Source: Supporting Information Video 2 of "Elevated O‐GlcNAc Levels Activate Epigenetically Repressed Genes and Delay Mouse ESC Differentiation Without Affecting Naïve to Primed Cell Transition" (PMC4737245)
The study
The authors ask how the protein modification O-GlcNAc influences mouse embryonic stem cells as they differentiate. They raise O-GlcNAc with GlcNAcstatin C (GNS, normally 1 µM), an inhibitor of the enzyme Oga that removes it, and compare with vehicle (DMSO).

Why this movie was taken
Videos 1 and 2 are cited together for 46C cells in adherent, serum-free monolayer neural differentiation with or without GNS. The caption does not say which treatment is in which video; by order this one may be GNS, but that is unsure. 46C cells carry GFP at the endogenous Sox1 locus, so green in cells reports Sox1 expression, a marker of neural progenitors. Single panel: a grey transmitted-light image of the cells with the green channel overlaid. Even green haze across the field may be background. The printed clock runs from day 0, 0:00 to day 3, 17:35 over 48 frames, roughly 1.9 h apart if evenly spaced. Scale bar 300 µm.

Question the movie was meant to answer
How do cell number, arrangement and Sox1-GFP signal change over time under these conditions, and when and where does any signal appear?

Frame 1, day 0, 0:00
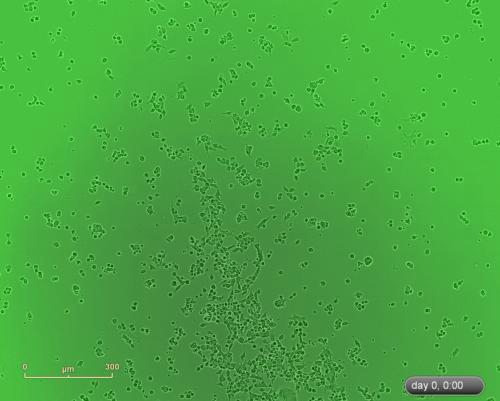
These are mouse embryonic stem cells plated in serum-free medium to become neural progenitors. Pluripotency is normally held by LIF together with BMP or serum signals. In other work, removing those signals lets the cells' own FGF4–Erk signalling move them out of the naive state and, over several days, into neuroectoderm, where Sox1 switches on. Because GFP sits at the Sox1 locus, each cell reports that step itself. The experiment asks whether O-GlcNAc, added to nuclear and cytoplasmic proteins by Ogt and removed by Oga, alters this exit; GNS blocks Oga and so raises the modification. Whether these cells received GNS is not certain.

At the start, the population looks recently seeded and attached. Most cells are single or in groups of a few, many still compact and rounded, while others have spread into spindle or angular shapes with short processes. Cells are far denser in one branching patch, probably from uneven seeding, so local contact and paracrine signalling such as FGF4 may already differ across the dish. No cell shows recognisable Sox1-GFP: the haze is smooth, ignores cell outlines and is weakest around the dense patch, as expected of background. The cells are therefore most likely still undifferentiated.

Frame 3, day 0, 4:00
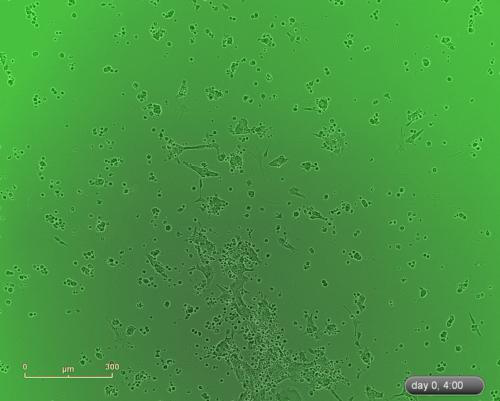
The cells are sorting into two behaviours: some grip the substrate and each other, while many stay poorly attached. In and around the dense patch, cells have flattened and drawn together into tight clusters and sheet-like islands, some bridged by processes about 100 µm long. This was already under way by 2 h, consistent with integrin-driven spreading and E-cadherin adhesion pulling neighbours together. The large, flat cells could instead be a minority that had already begun to differentiate before plating.

Away from the patch, most cells remain compact, and small round bodies now pepper the dense islands. These are probably dying cells or fragments, since death is common when embryonic stem cells lose serum and LIF, but loosely attached live cells would look similar. Individual divisions cannot be followed at this interval.

No cell shows Sox1-GFP. The haze only dims smoothly, supporting background, and four hours is too early to expect neural commitment.

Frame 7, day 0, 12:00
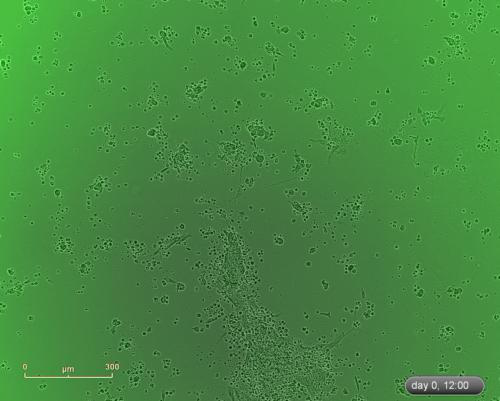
The population is consolidating where cells are crowded, while cells outside remain scattered and are probably dying in part. In the dense patch, separate islands and the gaps between them close progressively into one continuous mass with a narrow arm. This fits cell-cell adhesion and actomyosin tension drawing neighbours together, with division possibly adding cells. Crowding may also protect cells through contact and shared secreted factors, though the movie cannot test that.

Outside the patch, small round bodies increasingly surround the loose clusters. This strengthens the case for death and fragmentation during serum and LIF withdrawal, but without a death marker some could be live rounded cells.

The elongated cells keep changing shape and position between frames, and the long bridges seen at 4 h were gone by 6 h, so those links were transient extensions of motile cells rather than lasting connections.

No cell shows Sox1-GFP; the haze still varies smoothly, independent of cell outlines, so neural commitment is not yet detectable at 12 h.

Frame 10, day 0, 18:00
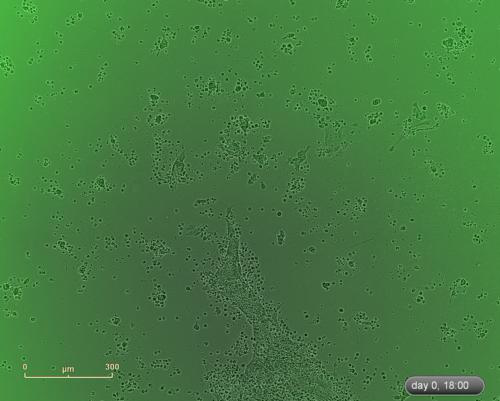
The crowded cells now behave as a cohesive sheet, pulling in their margins and keeping the round bodies mostly outside. By 16–18 h the mass has a smooth, sharply drawn edge along one side, its arm tapers to a point, and a fringe of round bodies lines its flanks. A continuous contour like this is what E-cadherin junctions coupled to contractile actomyosin at the border would produce. Probably the sheet is also shedding or excluding dying cells, though bodies that had settled there would look similar.

Scattered groups show little net growth: many are a few compact cells ringed by small round bodies, so any division there seems roughly offset by loss. Spindle-shaped cells remain motile. One pair beside the arm keeps its elongated form until 16 h and is gone from that place by 18 h, while others on the opposite side gather into a bundle and then splay apart.

No cell shows Sox1-GFP; the haze continues to dim smoothly, so neural commitment remains undetected.

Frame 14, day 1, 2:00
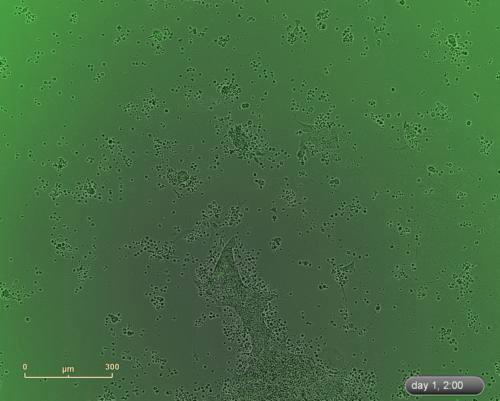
The cohesive sheet is remodelling its free end. Cells at the tip of the arm extend forward at 20 h, but by 26 h the end has drawn back by very roughly 100 µm into a broader, sharply bordered wedge. Clusters of round bodies now lie ahead of it. Tension along a junction-linked border probably outweighs the grip of the leading cells, though cell loss at the tip could also contribute.

Round bodies thicken along both flanks and around scattered groups, so death or detachment probably continues while the sheet persists. Spindle cells remain dynamic: the splayed bundle narrows by 20 h and is no longer recognisable by 22 h, while another cell beside the arm extends a long, thin process by 26 h.

The wedge and a few scattered groups look faintly greener than their surroundings at 26 h. This could be the first weak Sox1-GFP, but it barely exceeds the haze and needs to persist and strengthen before it can be called neural commitment.

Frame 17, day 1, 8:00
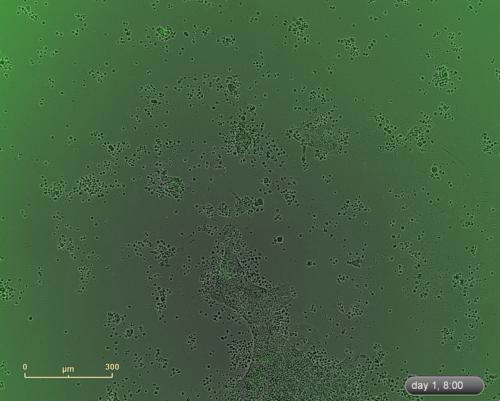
A few cells are now probably switching on Sox1, which strengthens the tentative reading at 26 h. The GFP in the wedge of the sheet and in one scattered compact group stays with those cells through 32 h and stands out more clearly as the haze dims, so it is not background. The dense mass also carries faint specks. Most cells remain negative, so exit from pluripotency looks asynchronous. In other work with this reporter, neural identity spreads later, to around half of cells by day 4 (PMC6857587), so these few may have been primed before plating; autofluorescence from dying cells could contribute, especially in the compact group.

The sheet's free end is meanwhile being buried under round bodies. By 30–32 h the wedge's sharp sides blur among them, so tension at its border can no longer be judged, while the concave flank behind it stays smooth and probably still taut. On the opposite side a shoulder of packed cells pushes out by roughly 60 µm, so the sheet is gaining ground despite the losses around it. Motile cells remain changeable: the long process beside the arm is gone by 28 h, and a spindle cell ahead of the tip at 30 h is no longer recognisable by 32 h.

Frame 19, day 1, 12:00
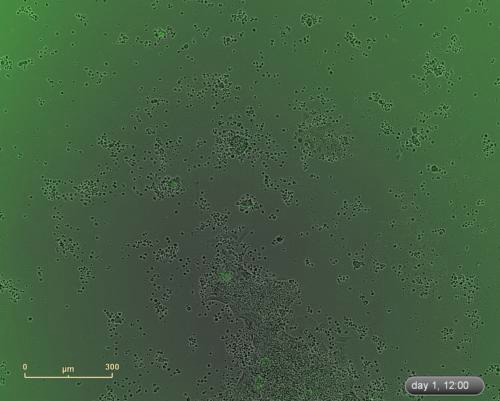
Sox1 is now probably coming on in more places, as small local patches. The patch in the wedge persists as a tighter focus, two further foci appear in the dense mass by 34 h and hold at 36 h, and a scattered cluster beside the sheet gains faint GFP at 34 h. The earlier compact group stays positive. Persistence at cell positions supports real reporter expression, although the signal is still weak and most cells remain negative. Patches could be sister cells inheriting the same state, or neighbours sharing local signals; the movie cannot separate these.

The sheet's concave flank is meanwhile becoming hard to follow, because round bodies crowd into the recess. Short lengths of smooth, curved edge still show between them, including one under the wedge at 36 h, so the border has not clearly relaxed; dying or loosely attached cells are more likely settling against it. The opposite shoulder edges further out and gains a straight, well-defined front, so the attached cells remain cohesive as they spread. Ahead of the tip, an elongated group rounds into a compact cluster, consistent with cohesion outweighing its grip on the substrate.

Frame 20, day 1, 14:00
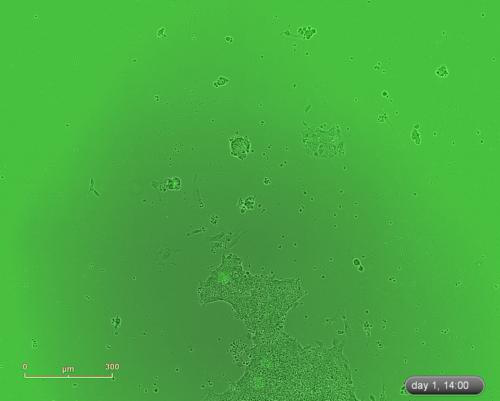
Most of the round bodies were not anchored. They vanish across the whole field within this one interval, with counts away from the sheet falling by more than four fifths, while the sheet and a few compact clusters stay in place. That is too sudden and widespread for cell death alone, and the companion culture clears at the same hour; most likely the medium was changed, washing away dead and weakly attached cells. The surviving population is therefore much smaller than it looked, and largely confined to cells with strong substrate and neighbour adhesion, including a few spindle cells ahead of the tip.

The sheet's flanks are now exposed as long, smooth, concave edges on both sides of a narrow waist, so its border is still taut, as cohesive cells pulling between anchored corners would make it.

Sox1-GFP persists in the wedge and, more faintly, in two foci of the dense mass and in the compact cluster beside the sheet, placing it in attached cells rather than loose debris. The most distant positive compact group has shrunk to a remnant; the haze saturates there, so its GFP cannot be read. The field-wide haze jump is probably fresh-medium fluorescence, not Sox1 induction, and could hide weak expression elsewhere too.

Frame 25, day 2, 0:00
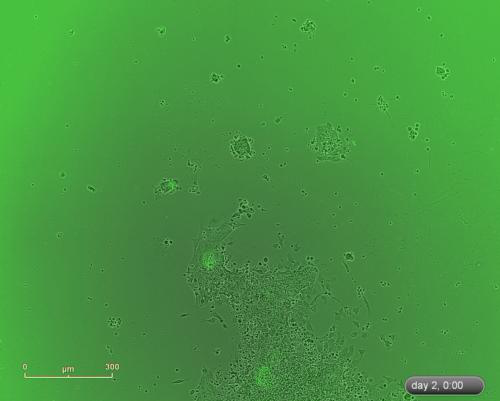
The sheet is switching from a taut, cohesive colony to one whose border cells spread and migrate. Its concave flanks stay largely smooth until about 42 h, then turn ragged, and by 48 h elongated cells lie in the gaps on both sides. Spread cells as well as round bodies break up the edge, so junctional tension has probably given way to cell-matrix traction. In other work, the transition to neural identity involves an E- to N-cadherin switch (PMC6857587), but nothing here tests that. The wedge's tip also advances, joining the cells ahead through a narrow bridge by 42–44 h that later broadens.

Sox1-GFP is strengthening in the same few places rather than spreading widely. The wedge focus brightens and moves forward about 70 µm with its cells, the two foci in the dense mass roughly double in brightness and draw together, and the compact cluster beside the sheet, already faintly positive at 38 h, climbs steadily to nearly twice that level. These rises remain when the fading haze is allowed for, so they reflect real expression. Most cells remain negative.

One isolated spindle cell retracts by 42 h and stays compact, probably dying.

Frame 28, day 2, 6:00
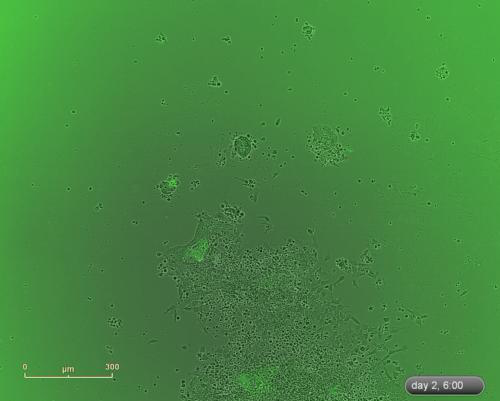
The sheet is now invading the empty ground beside it, extending the switch to spreading. Cells fill the recesses on both flanks progressively through 50 and 54 h, advancing roughly 100 µm or more, and the tip's bridge becomes a broad tract of cells. Spindle cells fan out from one flank at 52 h, and by 54 h much of the sheet has closed in behind them, as expected if motile edge cells pull ahead while adhesion keeps followers attached. Division probably contributes, but six hours is short for growth alone. Isolated groups barely expand, consistent with crowding favouring survival and growth.

Sox1-GFP is widening locally rather than becoming general. The wedge focus spreads into an angular patch near the border, the focus in the dense mass broadens sideways, and GFP sharpens at one edge of the large scattered colony. A very faint patch also appears mid-sheet. Division or spreading of positive cells, or recruitment of neighbours, could enlarge these patches; most cells remain negative.

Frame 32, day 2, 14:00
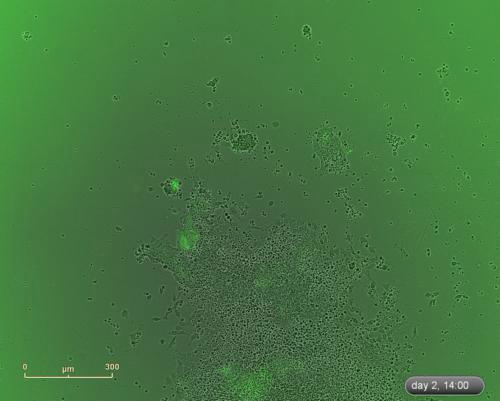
The sheet is growing outward and becoming more densely packed, so division is now probably a main contributor alongside migration. Cells close the recess along one flank, push the broad front forward roughly 75 µm and lengthen the tip, while the interior becomes tightly and evenly textured rather than thinning as pure spreading would predict. Border tension has not vanished everywhere: from 58 h a short, smooth concave edge forms beside an outward-pulling lobe, so the switch to traction I described is local.

Sox1-GFP is appearing in more places. The faint mid-sheet patch sharpens by 58 h and holds, supporting real expression; the deep focus broadens and gains a small neighbouring patch, and the compact cluster brightens. The large scattered colony spreads and gains faint GFP in its interior by 60–62 h. New, separated patches suggest independent onset, not only expansion of early positive cells. The wedge patch instead gathers into a rounder focus by 62 h, with a faint trail toward the tip, probably through local contraction or rearrangement. Most cells remain negative.

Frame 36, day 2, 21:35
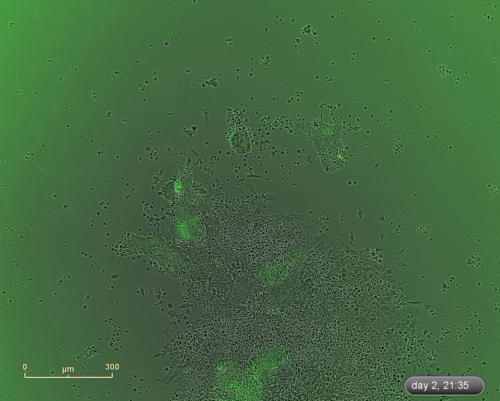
Sox1 induction is now advancing inside the crowded sheet as well as near its edge, by merging as well as enlarging patches. The mid-sheet patch grows while a separate faint focus appears nearby at 64 h; by 67.5 h they align, and by 69.5 h they form one oblique band. Another small focus emerges deeper in the sheet from about 64–66 h, and GFP also appears along one side of the round cluster ahead of the sheet, before the sheet touches it. Separate foci argue for recruitment of new Sox1-positive cells, though migration could also contribute. The deep patch brightens into a forked shape, and the outward-pulling lobe gains weak, diffuse GFP. Most cells remain negative, consistent with asynchronous commitment.

The sheet keeps filling in: cells pack the gap between tip and broad front, the far flank advances roughly 50 µm, and the tip reaches the positive compact cluster, whose GFP narrows to an intense spot. The wedge focus loosens again, so its earlier rounding was a transient rearrangement. Round bodies nearly double over the open ground in the single step to 65.6 h. The companion culture shows the same jump and the imaging clock shifts there, so plate handling probably scattered loose cells, adding to any continued death or shedding.

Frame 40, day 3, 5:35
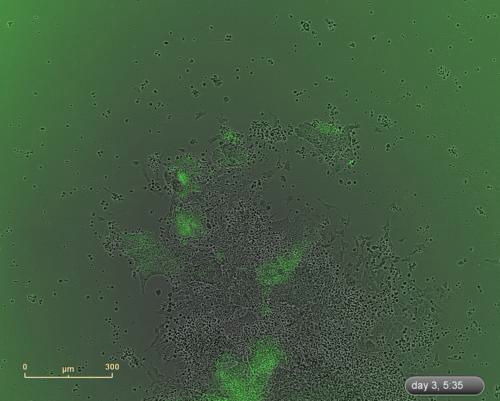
Sox1-GFP is consolidating into well-defined domains while new cells probably keep joining. The deep domain strengthens within a forked outline, the oblique mid-sheet band grows roughly fourfold in positive area, and the small focus behind it, now more distinct, is linked to it by a thin GFP-positive stalk at 77.5 h. The lobe's weak GFP becomes a broad patch, and fainter positive cells now surround the tip's intense spot. These gains hold when the dimming haze is allowed for, arguing for real induction, division or rearrangement of positive cells. Most of the crowded interior remains negative, so density alone does not trigger commitment.

The sheet also merges with its surroundings. Its front reaches the once-compact cluster ahead, whose GFP roughly doubles by 71.5 h and which then flattens, so its Sox1 rise came before the merger. Spread cells extend the far flank roughly 100 µm. A smooth concave edge beneath the lobe at 77.5 h suggests renewed tension between adhesion points, supporting traction and contractility acting side by side. The scattered colony's GFP also strengthens along one edge.

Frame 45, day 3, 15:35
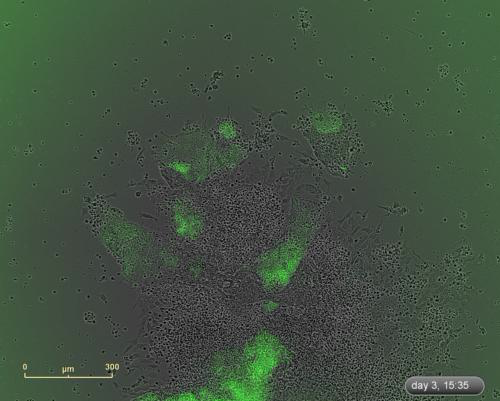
Sox1-positive cells are intensifying their reporter in established domains while new weak ones join. The mid-sheet band brightens most at its inner end and trails faint GFP toward the border, and the deep domain strengthens and extends sideways. Because haze is falling, this is probably accumulation of stable GFP, more positive cells, or both. Small faint patches between lobe and band, visible from about 80 h, persist, supporting new onset. The stalk I described did not last: its focus is separate by about 84 h and more compact by 87.5 h.

The tip and the cluster ahead have joined into a broad, weakly positive sheet with straight, taut-looking margins, while both bright foci persist at its edges. The lobe spreads outward and its concave edge disappears by about 80 h, so that tension was brief. Tightly packed GFP-negative cells still dominate and abut positive domains sharply, suggesting commitment is governed locally, by lineage or neighbour signals, rather than by density alone.

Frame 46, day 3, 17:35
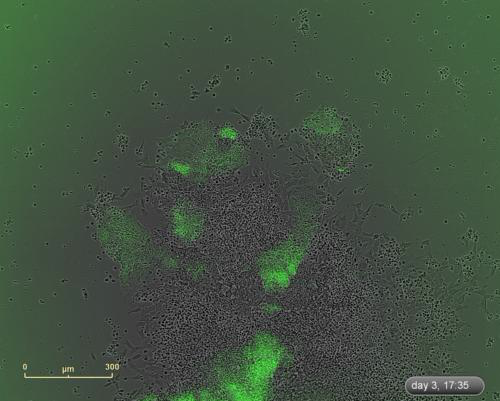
The Sox1-positive domains hold their places while the reporter keeps rising in some of them, and the sheet's front relaxes and fills in. In the mid-sheet band, GFP gathers into a few bright clumps at the inner end while the band's total rises by about a sixth, continuing its trend of recent hours, so accumulation or new positive cells probably act together with local packing. The focus at the outer edge of the tip's sheet also becomes much brighter for little gain in size. The small focus behind the band flattens and dims slightly but stays separate. The faint patches between lobe and band persist, supporting genuine weak Sox1 expression.

The tip's joined sheet loses its straight margins and rounds up as cells pack the gap beside the broad front, so that tension was also brief. The scattered colony's pointed end rounds too, and its GFP becomes more diffuse. Spindle cells along the far flank link into thin arcs around bare ground.

By the end, Sox1 induction remains a mosaic: bright domains, covering about 8% of the field, amid a crowded, GFP-negative majority. The companion culture reaches about 23% at the same clock time, but from a larger early sheet and without a confirmed treatment for either, so the difference cannot be attributed to raised O-GlcNAc.

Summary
Mouse embryonic stem cells leaving pluripotency must survive, organise and then enter the neural lineage, where Sox1 switches on. In this movie survival and growth came first. Scattered cells and a dense patch at 0 h gave way by 12–18 h to one cohesive sheet, probably held by cell-cell adhesion and border contractility, while round bodies gathered around it and the scattered groups. These vanished by 38 h, here and in the companion movie, probably in a medium change, leaving the sheet and a few attached groups, its border still taut. From about 44–48 h edge cells spread outward, the interior became densely packed and the sheet's visible area grew roughly fourfold by 69.5 h, probably by division plus migration, taking in neighbouring clusters.

Weak Sox1-GFP was tentative at 26 h, more convincing at 32–36 h and clear in a few foci by 48 h. Patches then enlarged, new ones appeared from 50–54 h, and some merged by 69.5 h. By 89.5 h bright domains lay among a crowded GFP-negative majority, showing asynchronous, local commitment.

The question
Partly answered. Attached cells fell to a small surviving population, exposed at day 1, 14:00, then grew into a large sheet by day 2, 21:35, while isolated groups mostly failed. Total numbers cannot be counted, because round bodies and dense packing obscure individual cells. Sox1-GFP was absent at day 0, tentative in the wedge at day 1, 2:00, and persisted there, in the dense mass and in one nearby cluster at day 1, 14:00. With the haze subtracted, it covered about 1% of the field at day 2, 6:00, 2% at day 2, 21:35 and 8% at day 3, 17:35. Background haze limits the onset time.

In the companion movie GFP also emerged at about 32–36 h but then spread faster, to about 23% of the field. Its sheet was about twice as large at 38 h and remained larger, which explains only part of the gap. With one field each and no confirmed treatment, no O-GlcNAc effect can be judged.

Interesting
Sox1-positive cells form coherent domains, several with sharp borders against crowded negative neighbours. They could be clones or groups sharing signals such as Notch or FGF. The pattern is clear, its cause unknown. Sparse heritable labelling with single-cell tracking would separate the two.

Attached growth is concentrated where seeding was dense, in both movies, suggesting that contact or secreted factors protect cells during serum and LIF withdrawal. In other work about 30% of these cells die after leaving self-renewal (PMC6307859). Confidence is moderate, since better local attachment could also explain it. Controlled seeding densities, conditioned medium and a live caspase reporter would test this.

GFP-positive cells in the outer lobe and tip sheet look smoother than the negative interior at the end. Commitment might accompany flatter, more epithelial organisation, or spreading might favour Sox1. Confidence is low, because the bright domains inside the mass differ less and the companion movie's positive areas are no smoother than its negative ones. Confocal imaging of cell height, E- and N-cadherin and Oct4, plus micropatterns that constrain spreading, would help.

